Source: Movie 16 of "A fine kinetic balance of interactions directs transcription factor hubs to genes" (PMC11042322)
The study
The authors use lattice light-sheet imaging of living early Drosophila embryos, single-molecule tracking and genomics to ask how local high-concentration accumulations of a transcription factor ("hubs") relate to its target genes. They compare normal Zelda with mutants.

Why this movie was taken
It belongs to a set filming Zelda together with transcription of one gene, Antp, in normal and mutant embryos. This one shows a ZF5 mutant embryo in nuclear cycle 14. In ZF5, two cysteines in the fifth zinc finger are changed to serines, which stops Zelda recognising its usual DNA motif in vitro. Gray is mNeonGreen-ZF5. Magenta is MCP-mCherry, which binds the MS2 RNA tag and marks nascent Antp-MS2 transcripts; it has no nuclear localisation signal, so there is also cytoplasmic background. Single view, both channels overlaid, from 3D volumes (planes 0.3 µm apart) taken about every 5.5 s. Printed clock runs 0 to 13 min 39.5 s. Scale bar 2 µm.

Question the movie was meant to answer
How is the mutant Zelda distributed in nuclei over time, and how does it relate in space and time to any sites of Antp transcription?

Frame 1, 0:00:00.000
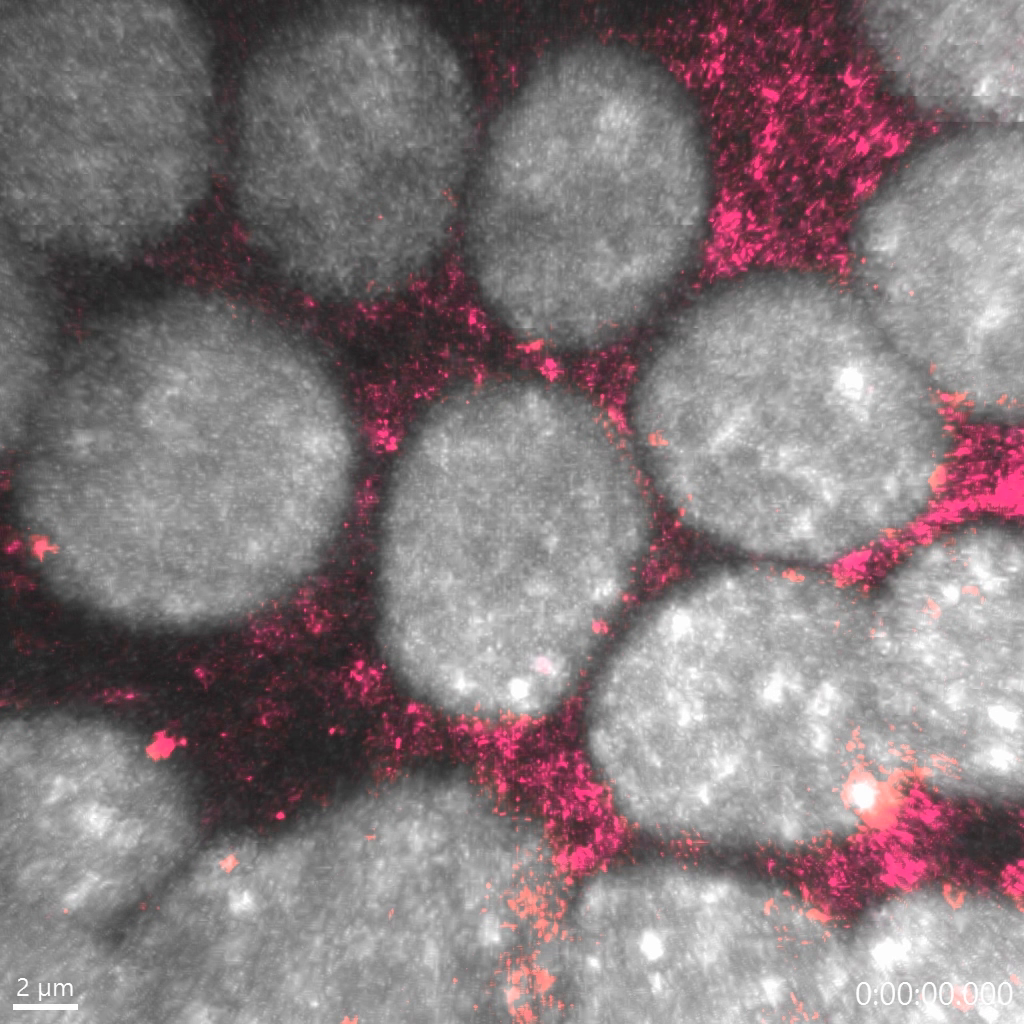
These are interphase nuclei of a nuclear cycle 14 embryo, when the zygotic genome switches on broadly and membranes normally grow down between nuclei that have shared one cytoplasm. Zelda, a maternally supplied pioneer factor, normally binds CAGGTA-like motifs through its zinc fingers, helps open chromatin and concentrates in short-lived hubs. Losing motif recognition through ZF5 tests whether accumulation depends on that recognition, and whether the mutant protein still meets Antp when the gene is transcribed.

ZF5 Zelda is clearly still imported and retained, because it fills every nucleus and is scarce in the cytoplasm. It is not uniform either: a fine-grained nucleoplasmic pool coexists with a few large, intense foci, prominent in some nuclei and weak or absent in others. The foci could be protein held on other sequences, such as repetitive heterochromatin, or self-association; differences between nuclei may partly reflect depth in the volume.

MCP lies mostly between nuclei, as expected without a localisation signal. Convincing Antp transcription is rare. One small MCP spot sits inside the central nucleus beside ZF5 foci, a candidate site. The brightest overlap, at the edge of a neighbouring nucleus, adjoins cytoplasmic MCP clumps, so it may be an aggregate or a superposition. Persistence will help to distinguish these.

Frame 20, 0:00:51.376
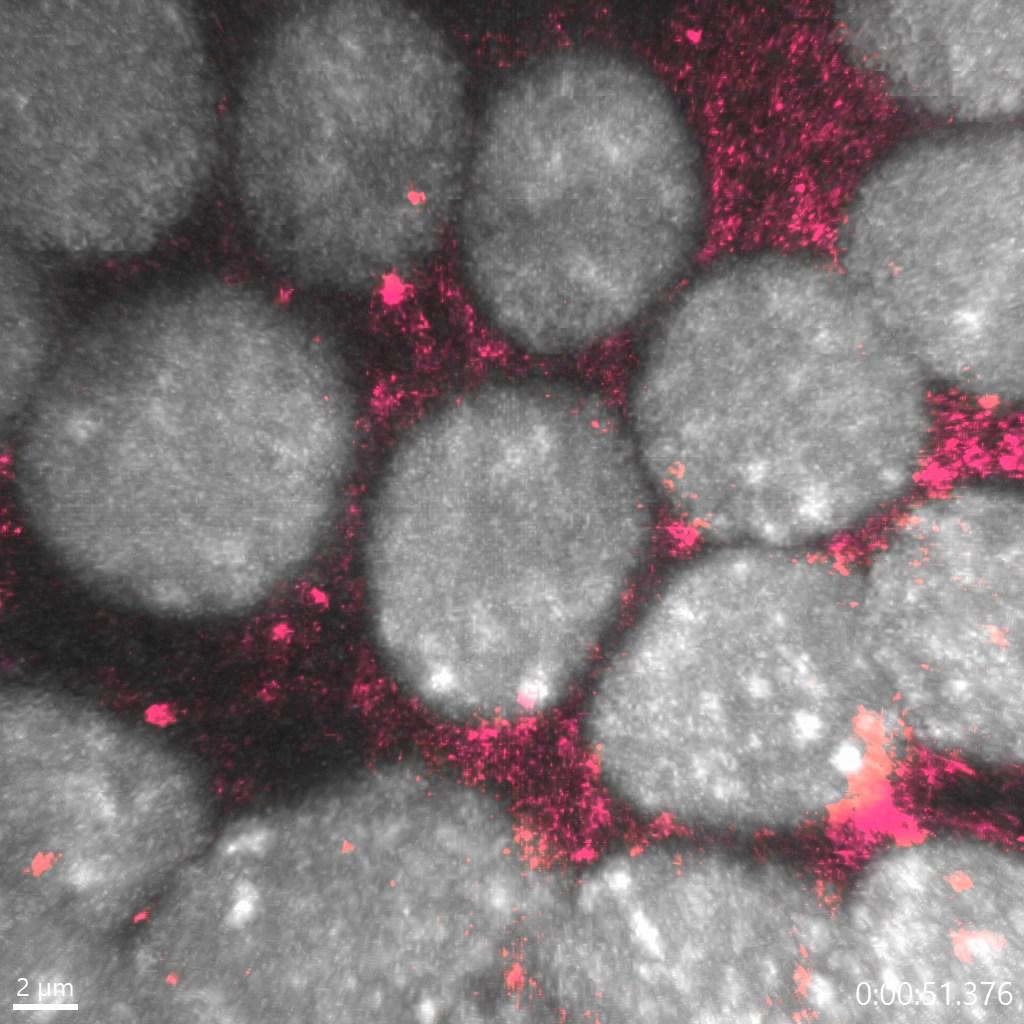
The mutant Zelda stays nuclear, but its large accumulations rearrange within tens of seconds. The prominent focus in the nucleus up and right of the central one is lost from view about halfway through, while bright foci remain at the lower pole of the central nucleus. ZF5 therefore still concentrates locally, probably through other contacts, though chromatin moving in depth could also hide a focus.

The small MCP spot in the central nucleus recurs in every volume and still lies against a ZF5 focus. Its signal adds to the ZF5 signal instead of merely covering it, which places it at the depth of the nucleus and makes a nascent Antp site likely. A second MCP spot with the same property appears from 0:18 to 0:29 in the nucleus cut by the right edge of the field, so a second active site is probable but only partly in view. A further spot in a dim upper nucleus has no obvious large ZF5 focus beside it and could be a particle above or below that nucleus.

The earlier bright overlap now looks like superposition: MCP there has spread into a clump continuous with the cytoplasm between nuclei, and the ZF5 focus sits separately beside it, at the nuclear edge.

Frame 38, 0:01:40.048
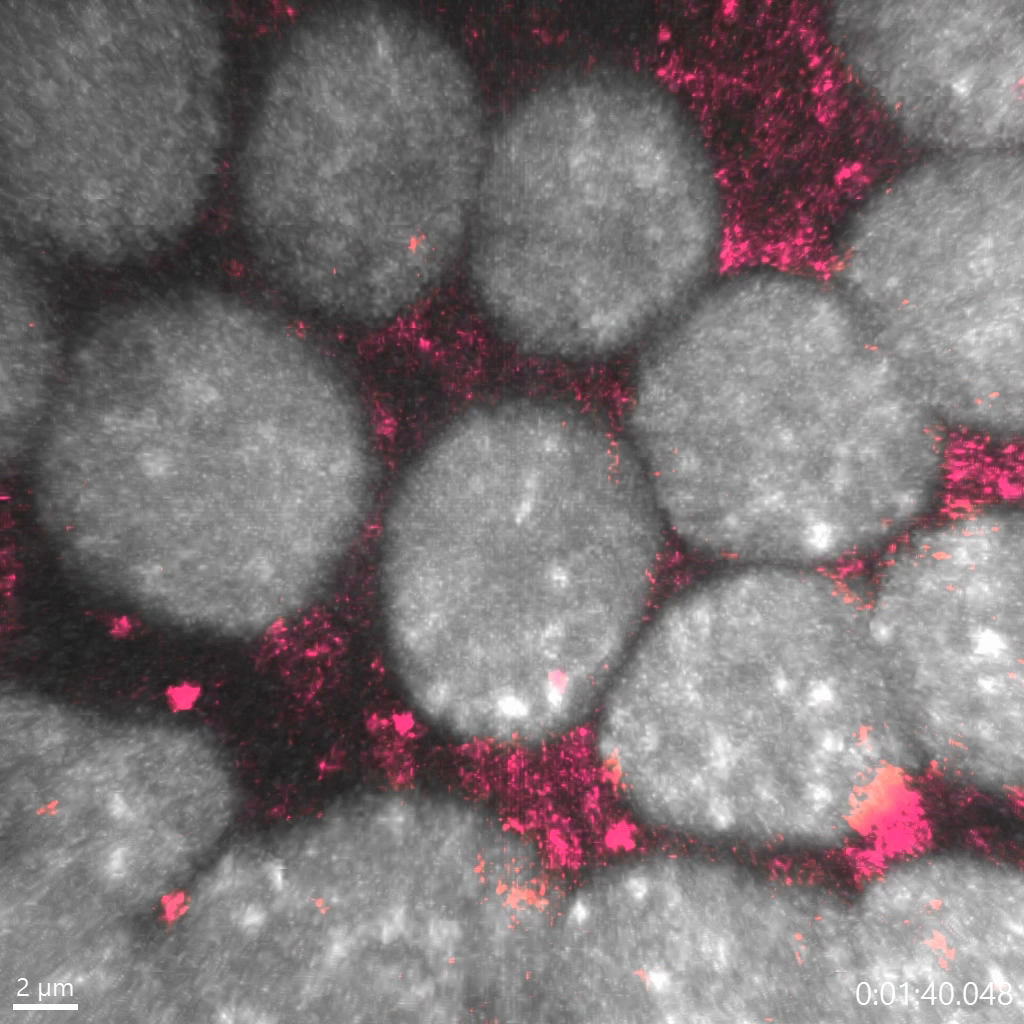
The MCP spot in the central nucleus now looks much more like a genuine Antp transcription site. It persists throughout the interval and moves about a micrometre inward from the lower pole relative to the nuclear envelope, so it is less likely to be cytoplasmic MCP overlapping the edge. Sustained signal would fit continued polymerase loading at one locus, with chromatin motion carrying it, though nuclear rotation could also contribute.

Mutant Zelda does not stay with it equally. A large ZF5 focus abuts the spot at first, is weak or absent beside it late in the interval, then one lies just below it again while MCP remains. Continuous contact with a large focus therefore seems unnecessary for ongoing transcription, although smaller accumulations or foci at other depths could be missed.

In the nucleus beside the MCP clump, ZF5 foci brighten and fade within roughly 10–20 s, while the clump stays at the nuclear border, supporting a cytoplasmic aggregate. The upper nucleus's MCP spot recurs but is weak, and remains uncertain.

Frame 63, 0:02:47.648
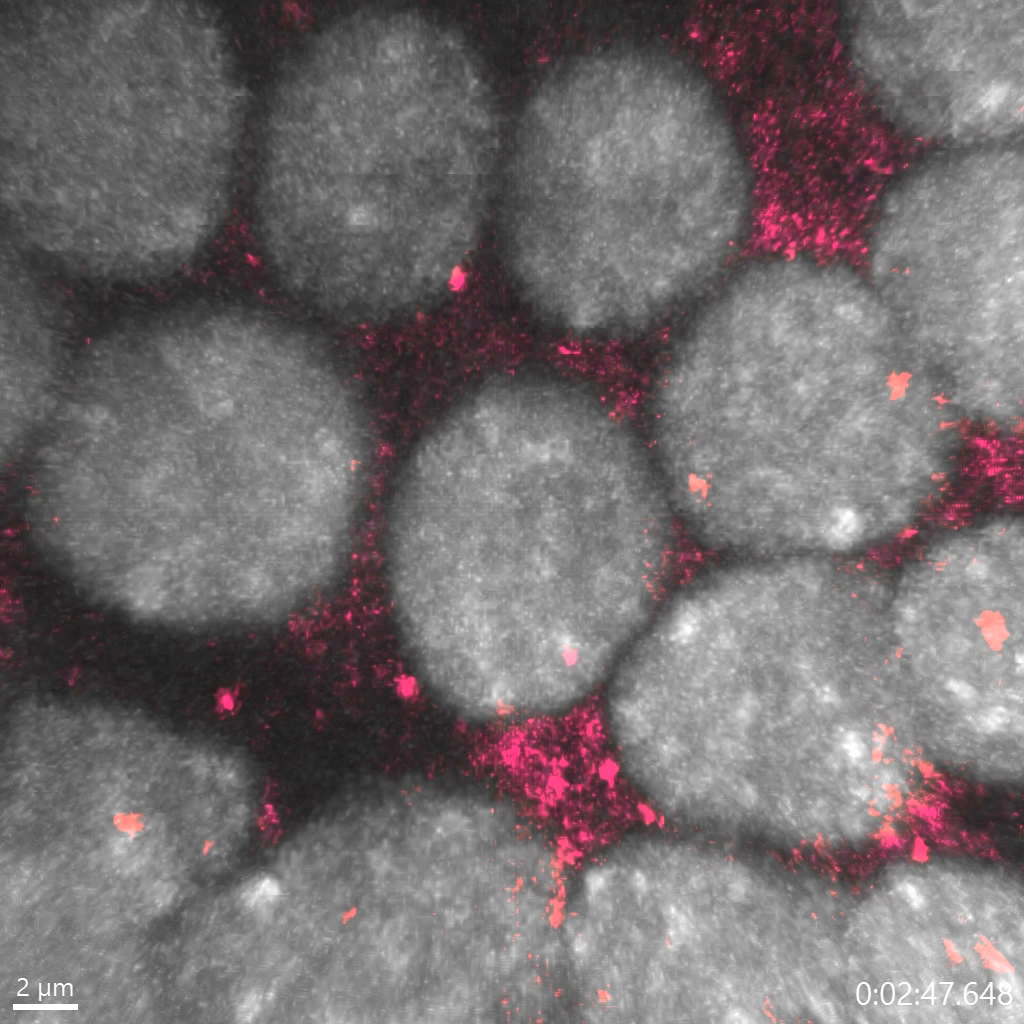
Antp transcription in the central nucleus probably continues while mutant Zelda rearranges around it. The MCP spot is present in every volume of this interval and stays 1.5–2.5 µm inside the lower pole, dimming around 2:17 and recovering by 2:28. That fits fluctuating polymerase loading at one locus. ZF5 foci at that pole come and go: little enrichment lies beside the spot at about 2:07–2:17, then moderate enrichment returns by 2:28 and is still beside it at 2:47. Since MCP is strong at 2:07 with little ZF5 nearby, an uninterrupted large focus seems unnecessary, although smaller or out-of-depth contacts remain possible.

The nucleus up and right of it gains two MCP spots late in the interval, neither on its large ZF5 focus. Their signal covers the ZF5 signal without adding to it, so they probably lie above or below the nucleus.

The upper nucleus's candidate is weakened: its MCP signal now lies at the nuclear border, suggesting a cytoplasmic particle if it is the same one. The MCP clump beside the lower-right nucleus repeatedly reshapes and fragments without leaving the border, unlike the compact central spot.

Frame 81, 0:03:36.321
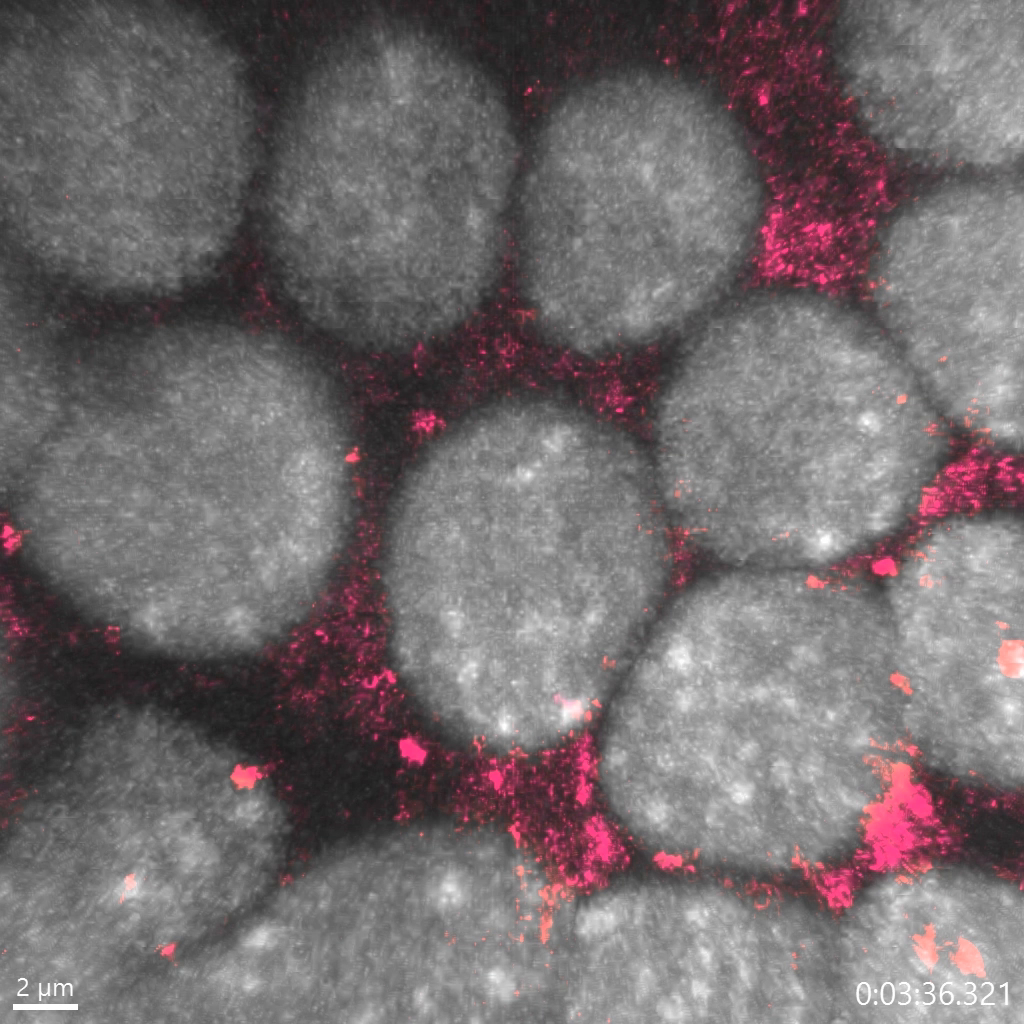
Mutant Zelda concentrates again beside the probable Antp site in the central nucleus. A ZF5 focus brightens against the MCP spot from about 3:09 to 3:25, falls back at 3:30 and partly returns by 3:36. The locus can therefore regain a large accumulation after losing one, consistent with repeated encounters. MCP fluctuates from volume to volume instead of declining: it is small at 3:20–3:25, large and clear at 3:30, and small again at 3:36. The dim moments fall where the spot lies over the bright focus, which can hide MCP in the overlaid view, so they cannot be read safely as less RNA. Nor does the focus bring an obvious sustained rise in MCP.

The two MCP spots in the nucleus up and right remain doubtful: one fades within about 10 s and the other ends up at the nuclear border, where a cytoplasmic particle would lie.

The MCP clump beside the lower-right nucleus swells and overlaps that nucleus around 3:28, then draws back without a matching ZF5 focus, reinforcing the cytoplasmic aggregate reading. In the lower-left nucleus, an intermittent MCP spot ends over a small ZF5 focus, but without clearly adding to its signal, so it may only lie above or below it.

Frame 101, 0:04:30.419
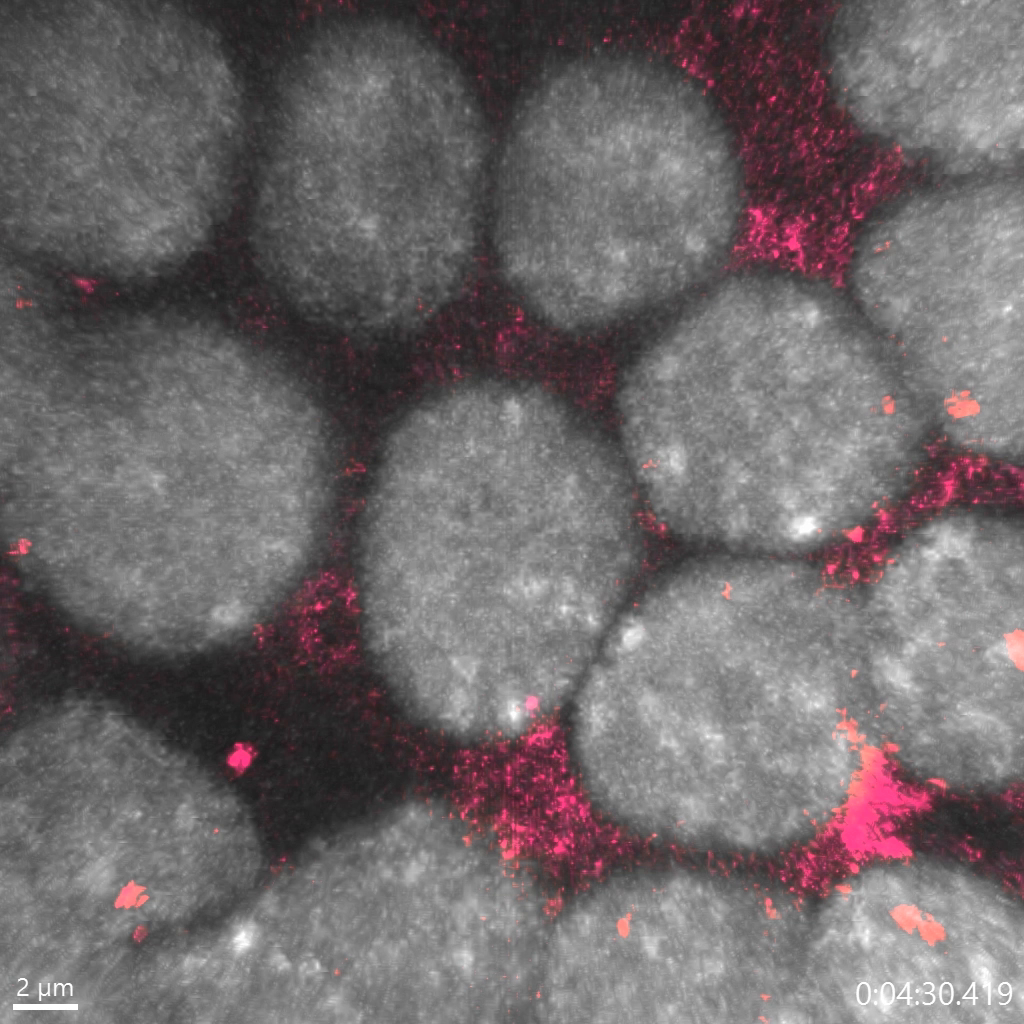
The probable Antp site in the central nucleus stays active, and mutant Zelda now keeps a large focus next to it for most of the interval. The MCP spot becomes compact and brighter around 3:44 and 4:03, then shrinks by 4:22 while the ZF5 focus remains. The earlier weakening was therefore reversible, perhaps through fluctuating polymerase loading, motion in depth or masking by the bright focus. The two signals mostly touch side by side, and the focus shifts from beneath the spot to its flank, as if accumulation and locus move partly independently.

In the nucleus up and right, a strong ZF5 focus recurs at the lower pole with only a brief MCP neighbour near 3:44, so large foci can form without detectable sustained Antp transcription. Foci inside the lower-right nucleus brighten around 4:03–4:11 and are lost by 4:22.

The lower-left nucleus's MCP spot now recurs throughout, but it is large and irregular, shifts toward the border, and for the most part covers the ZF5 signal without clearly adding to it. It is more likely cytoplasmic MCP above or below the nucleus than a transcription site.

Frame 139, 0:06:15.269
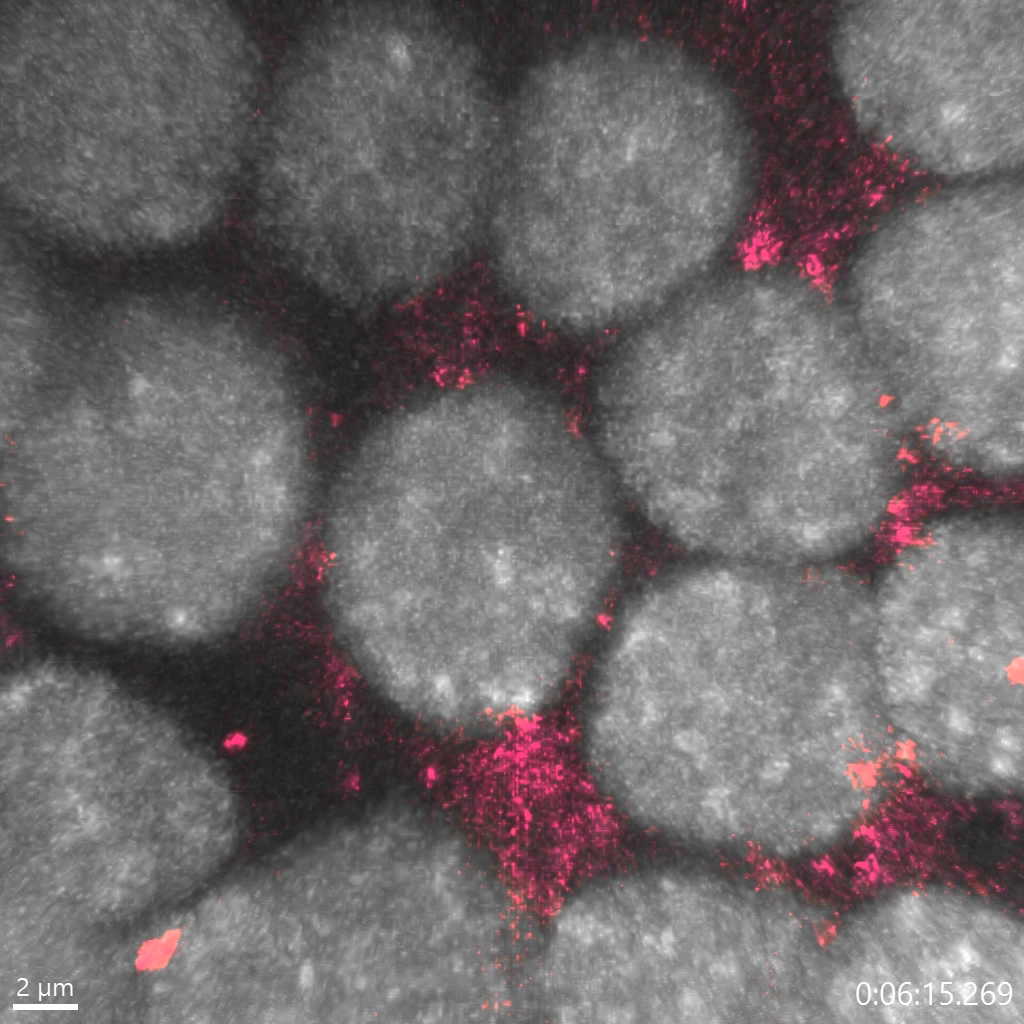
Mutant Zelda holds an accumulation near the probable Antp site in the central nucleus for most of this interval, while the transcription signal fluctuates. The MCP spot is weak at 4:46, clear at 4:58, not distinct at about 5:03, and returns against the ZF5 focus from 5:14 to 5:47. It is faint by 5:58 and no longer resolved at 6:15, when cytoplasmic MCP overlaps that pole. The focus is still recognisable at 6:15, so its presence does not set RNA output from moment to moment. The spot also passes from one flank of the focus to the other, suggesting neighbouring structures that shift relative to each other rather than one fixed complex.

The lower-left nucleus's MCP ends as a large, irregular patch at the junction with the next nucleus, as expected of a cytoplasmic aggregate. Compact MCP bodies also persist between nuclei without ZF5, so compactness and persistence alone do not prove transcription.

Elsewhere ZF5 stays dynamic: the strong focus in the nucleus up and right has weakened by 4:46, and foci in the lower-right nucleus regroup and weaken.

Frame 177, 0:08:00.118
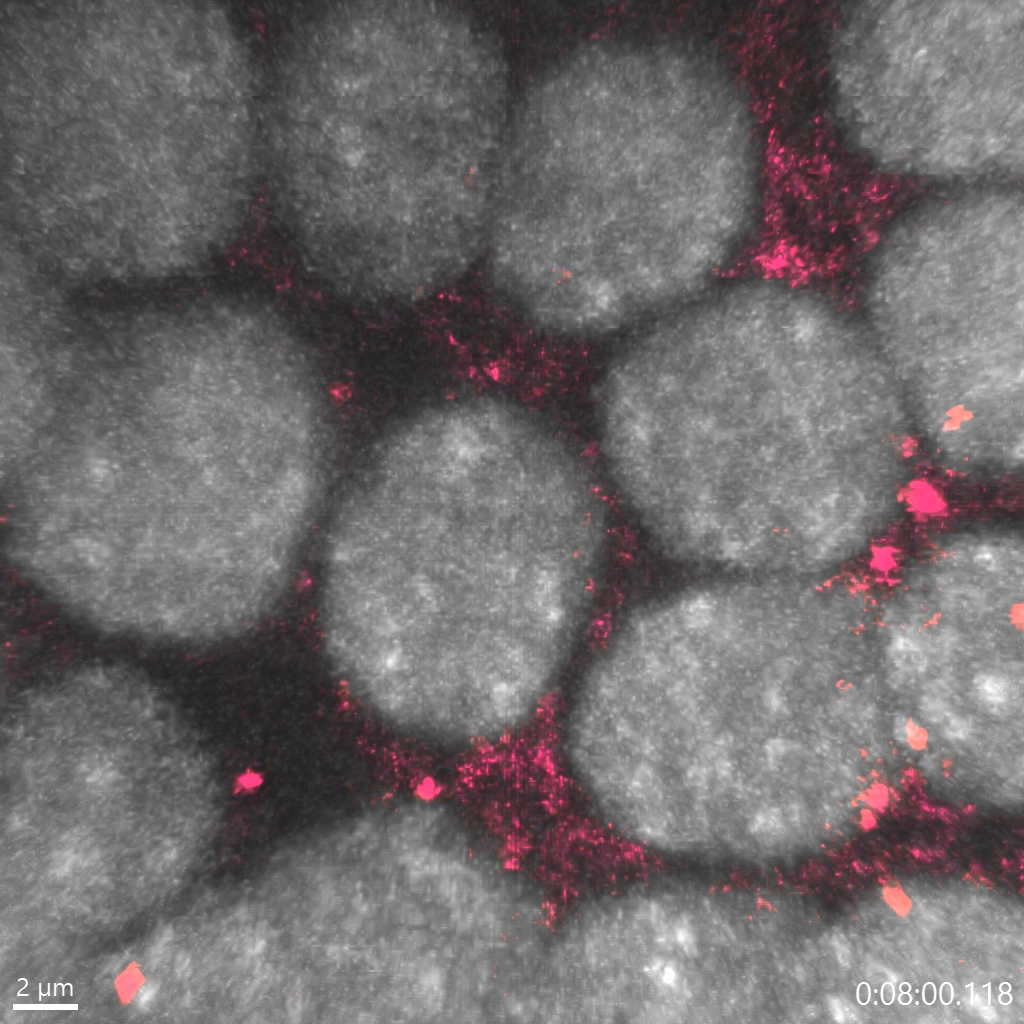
Antp transcription at the probable site in the central nucleus appears to have stopped, or fallen below detection. No distinct intranuclear MCP spot returns in the sampled moments after 6:15, a longer gap than the earlier dips. The locus may be between bursts, though movement out of depth is possible. Mutant Zelda still forms foci in this nucleus, several near its lower pole and flank by 8:00, so accumulation does not require detectable Antp output.

The nucleus below it makes the same point: a strong ZF5 focus is present from about 7:07 to 8:00 without an MCP partner. Some accumulations thus seem to last longer than the 10–20 s foci noted earlier, unless different ones form at the same place.

MCP meanwhile gathers into compact bodies between nuclei on the right. Another grows beside the central nucleus's flank, peaks around 7:07–7:24, then fades, all in cytoplasm, so even spot-like, transient MCP signals can be non-transcriptional. The lower-left patch also persists near a nuclear border; its neighbouring ZF5 focus at 8:00 is probably coincidental.

